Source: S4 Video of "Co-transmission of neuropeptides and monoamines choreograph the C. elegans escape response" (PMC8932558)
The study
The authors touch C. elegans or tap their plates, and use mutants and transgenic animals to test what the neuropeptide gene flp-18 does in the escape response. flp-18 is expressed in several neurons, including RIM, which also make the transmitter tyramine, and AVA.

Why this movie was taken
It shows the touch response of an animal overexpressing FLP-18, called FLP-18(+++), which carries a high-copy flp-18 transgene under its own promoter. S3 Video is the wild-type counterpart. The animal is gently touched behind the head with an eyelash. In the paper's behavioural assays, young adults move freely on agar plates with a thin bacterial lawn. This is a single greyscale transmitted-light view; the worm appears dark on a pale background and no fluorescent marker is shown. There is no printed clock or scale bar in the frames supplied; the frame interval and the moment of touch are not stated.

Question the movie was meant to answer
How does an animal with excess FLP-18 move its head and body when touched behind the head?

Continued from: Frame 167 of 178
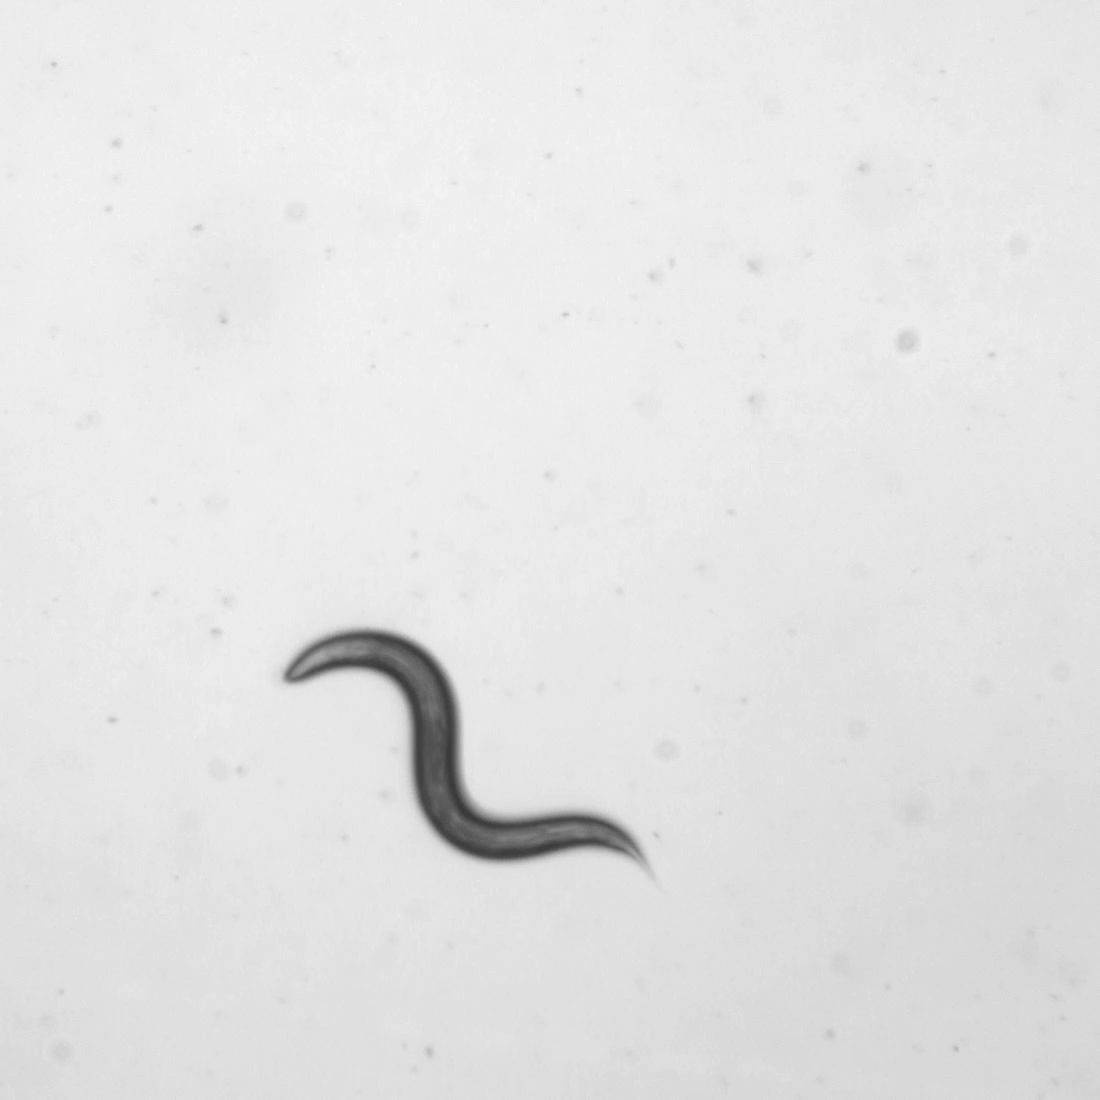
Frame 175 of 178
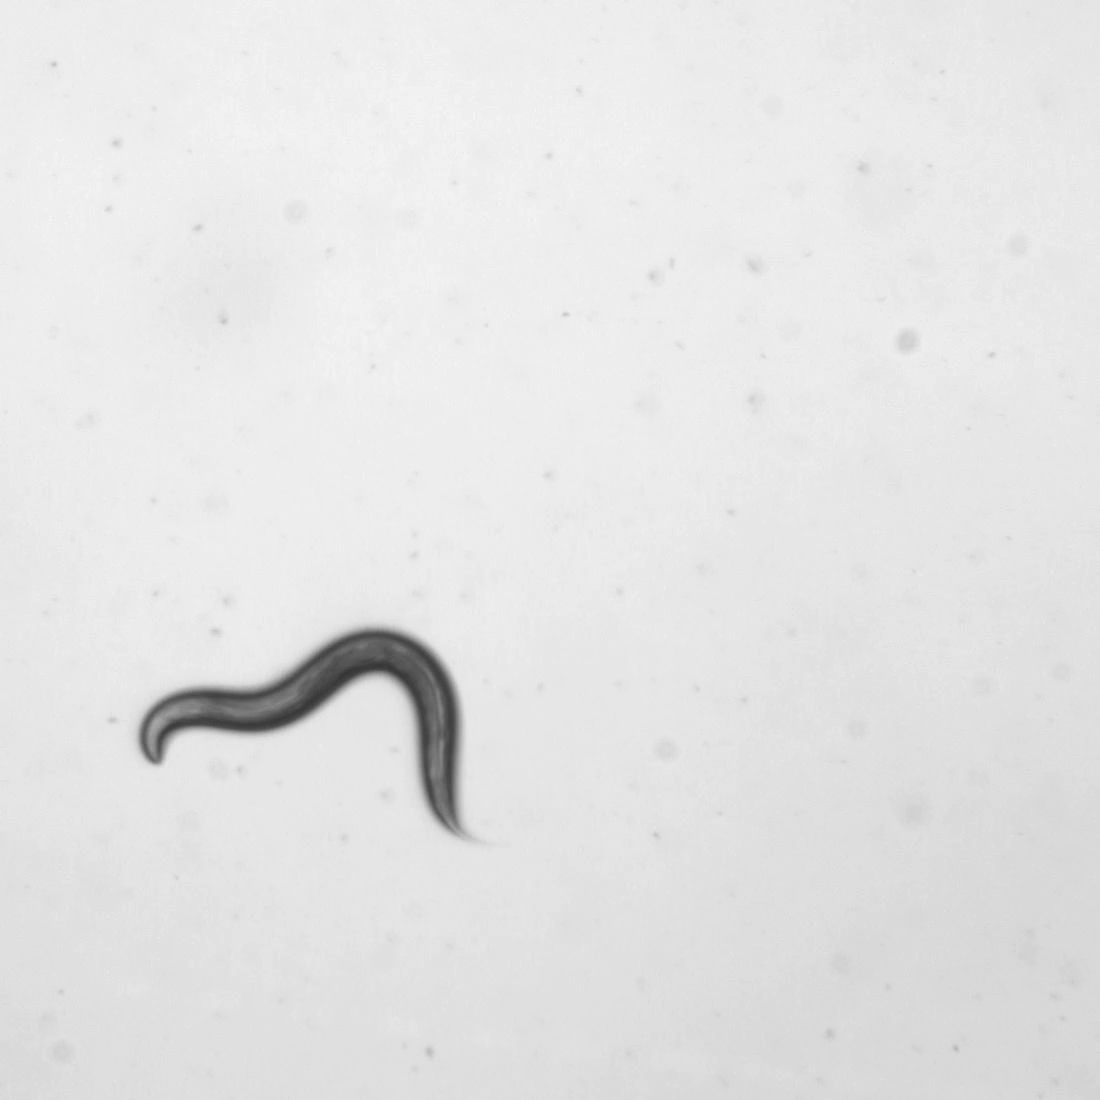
The worm keeps crawling forward, probably still under AVB and B-type motor neuron drive, with no sign of AVA-driven backing returning. It advances by about a third of a body length: the deep bend formed by the neck holds its place on the agar and now lies near midbody, while the tail is drawn out of the rear bend along the existing path.

The head first straightens out of its old curl and bends shallowly to the opposite side. Within about three frames its tip then hooks sharply back, as neck and head muscle on the other side shorten. This looks like rapid head-circuit activity over the slower body wave, consistent with suppression remaining lifted. The hook may instead be the next half-wave starting early.

The head does not repeat the open-and-curl to one side, so my last note made its timing sound too regular. The intervening bend is shallow, again arguing against uniformly exaggerated forward bending from excess FLP-18.

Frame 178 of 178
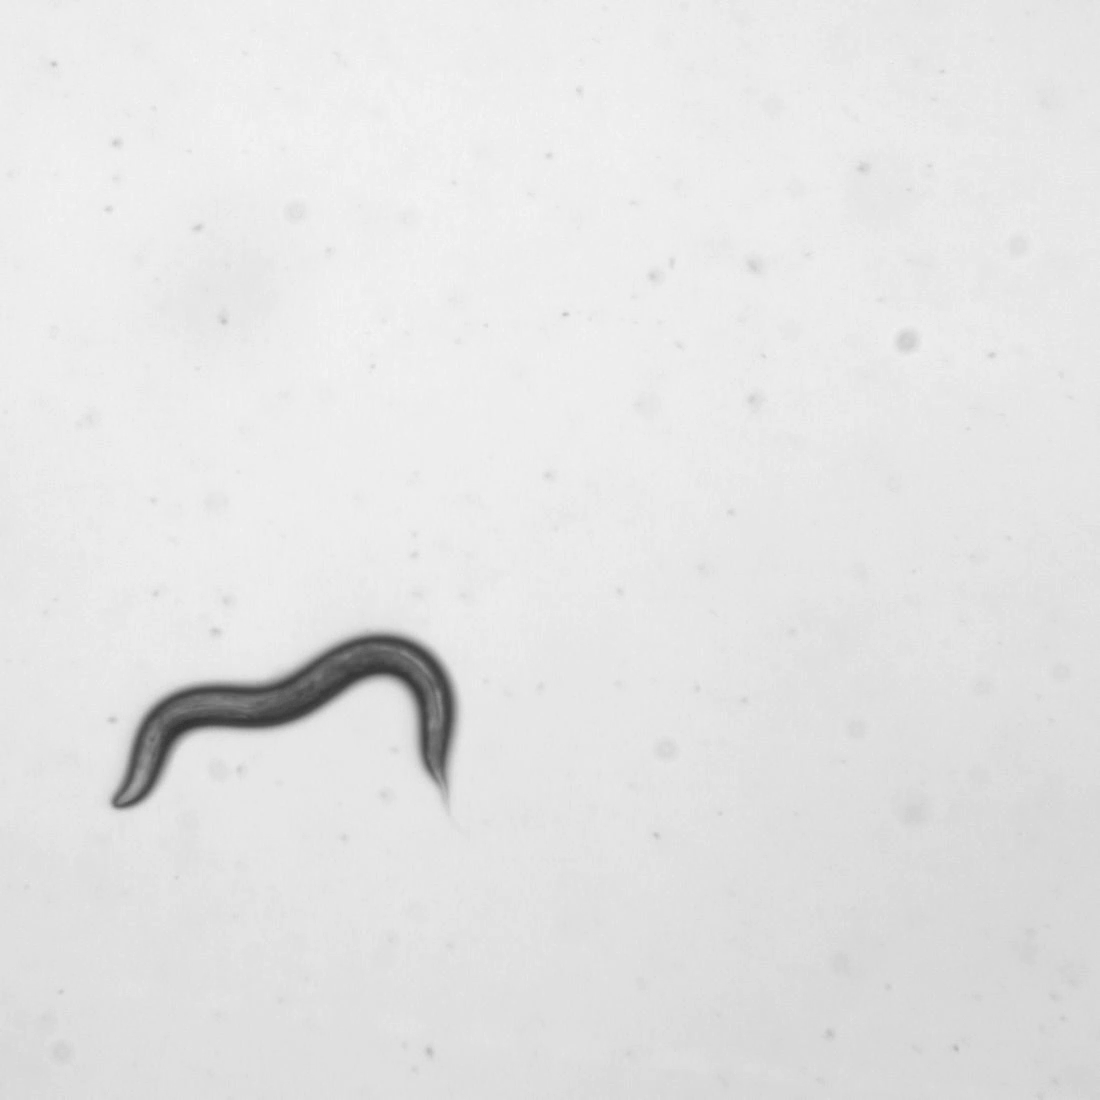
The worm is still crawling forward, probably under AVB and B-type motor neuron drive, and advances by roughly a tenth of a body length. The tail follows along its existing path, and the head hook opens steadily as the nose pushes on, leaving its bend in the neck. That favours the hook as the start of the next half-wave rather than an extra head swing, settling the choice left open in my last note. The tip then flexes the other way, so head muscles remain active and nothing suggests renewed suppression.

Across the movie, this FLP-18(+++) animal went through touch, long reversal, deep turn and forward crawl. Its backing bends turned through about 180 to 200 degrees, against about 130 to 145 in the wild-type S3 Video, while its forward bends were no deeper overall. Its nose also kept flexing while backing, where the wild-type nose bent smoothly once per half-wave. Excess FLP-18 may therefore oppose head suppression and deepen bending mainly while the worm backs, perhaps by raising muscle excitability. Comparing one animal of each kind cannot establish this.

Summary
C. elegans moves by bending alternate sides of its body-wall muscle. From other work, AVB and B-type motor neurons favour forward waves and AVA and A-type neurons backward ones, while RIM tyramine relaxes neck muscle through LGC-55 [PMC4562599]. None of these was recorded here.

From frame 41 to about 58 the worm crawled forward, its head alternating sides. The eyelash crossed the neck by frame 54 and probably pressed firmly at frames 59–60, exciting ALM and AVM. Backing began at about frame 61. Deep tail-to-head waves followed, but they slackened: about 6% of a body length per frame to frame 82, 4–5% to about frame 102, then about 3%. Backing covered about 2.5 body lengths by frame 112. From frame 110 the head curled tightly; it met the body near frames 116–118 as tail progress stopped, and crossed it at 121–123 as forward thrust resumed. The loop opened by frame 142, leaving the worm headed roughly at right angles to its course before touch. It then crawled forward with an active head to frame 178, curving back to within about 10–30 degrees of that first course. Times are in frames because the interval is unstated.

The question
When touched behind the head, this FLP-18(+++) animal backed with U-shaped bends of about 180–200 degrees, and its head was not held quiet. The nose reversed its bending about every three frames, as often as in forward crawling, and repeatedly swung to or beyond the edge of its own track (frames 64, 75, 84, 95 and 102). In the wild-type S3 Video, backing bends were about 130–145 degrees, the nose bent smoothly once per half-wave (about every 6.5 frames), and it stayed close to its track until the approach to the turn. Forward bends and forward nose activity were similar in the two animals, so the difference lies mainly in the backing phase. Backing speed per frame was also similar at first, but this reversal lasted about twice as many frames (roughly 50 against 25) and covered nearly twice the distance. These comparisons of duration assume the same frame rate.

The movie therefore shows weaker head suppression and deeper backing bends than its wild-type counterpart, in one animal of each kind. Raised neck and body muscle excitability is one explanation, but neither muscle activity nor peptide is reported here. Other work complicates it: in hyperexcitable acr-2 mutants, FLP-18 and muscle NPR-5 damp contraction [PMC3642046], and raising FLP-18 shortened reversals elsewhere [PMC5965667], unlike the long one here.

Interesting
1. Two head rhythms seem to coexist during backing. Large uncurlings were locked to the body wave, recurring when a bend reached the neck, while small quick nose flexes rode on top (clearest at frames 67–68, 104–105 and 107–109). The first may be backward-wave drive to neck muscle, the second the foraging circuit escaping suppression. I am fairly confident of the movements, less of the causes. Neck-muscle and head motor neuron calcium imaging during reversal, with and without LGC-55 or NPR-5, would separate them.

2. The backward rhythm slowed, from about 7–8 frames per half-wave early to 9–12 late, while bends stayed deep. Bend depth and wave rate are therefore separable here, and AVA drive may have been fading before the turn. The slowing is clear; the cause is a guess. AVA imaging alongside bend tracking across flp-18 doses would test it.

3. The turn began when the head tightened at the point where it had previously uncurled, several frames before the tail changed direction. Neck bending might thus help convert a reversal into a turn. This is speculative, since the turn circuit could cause the tightening. Optogenetically relaxing or exciting neck muscle late in reversal would test it.

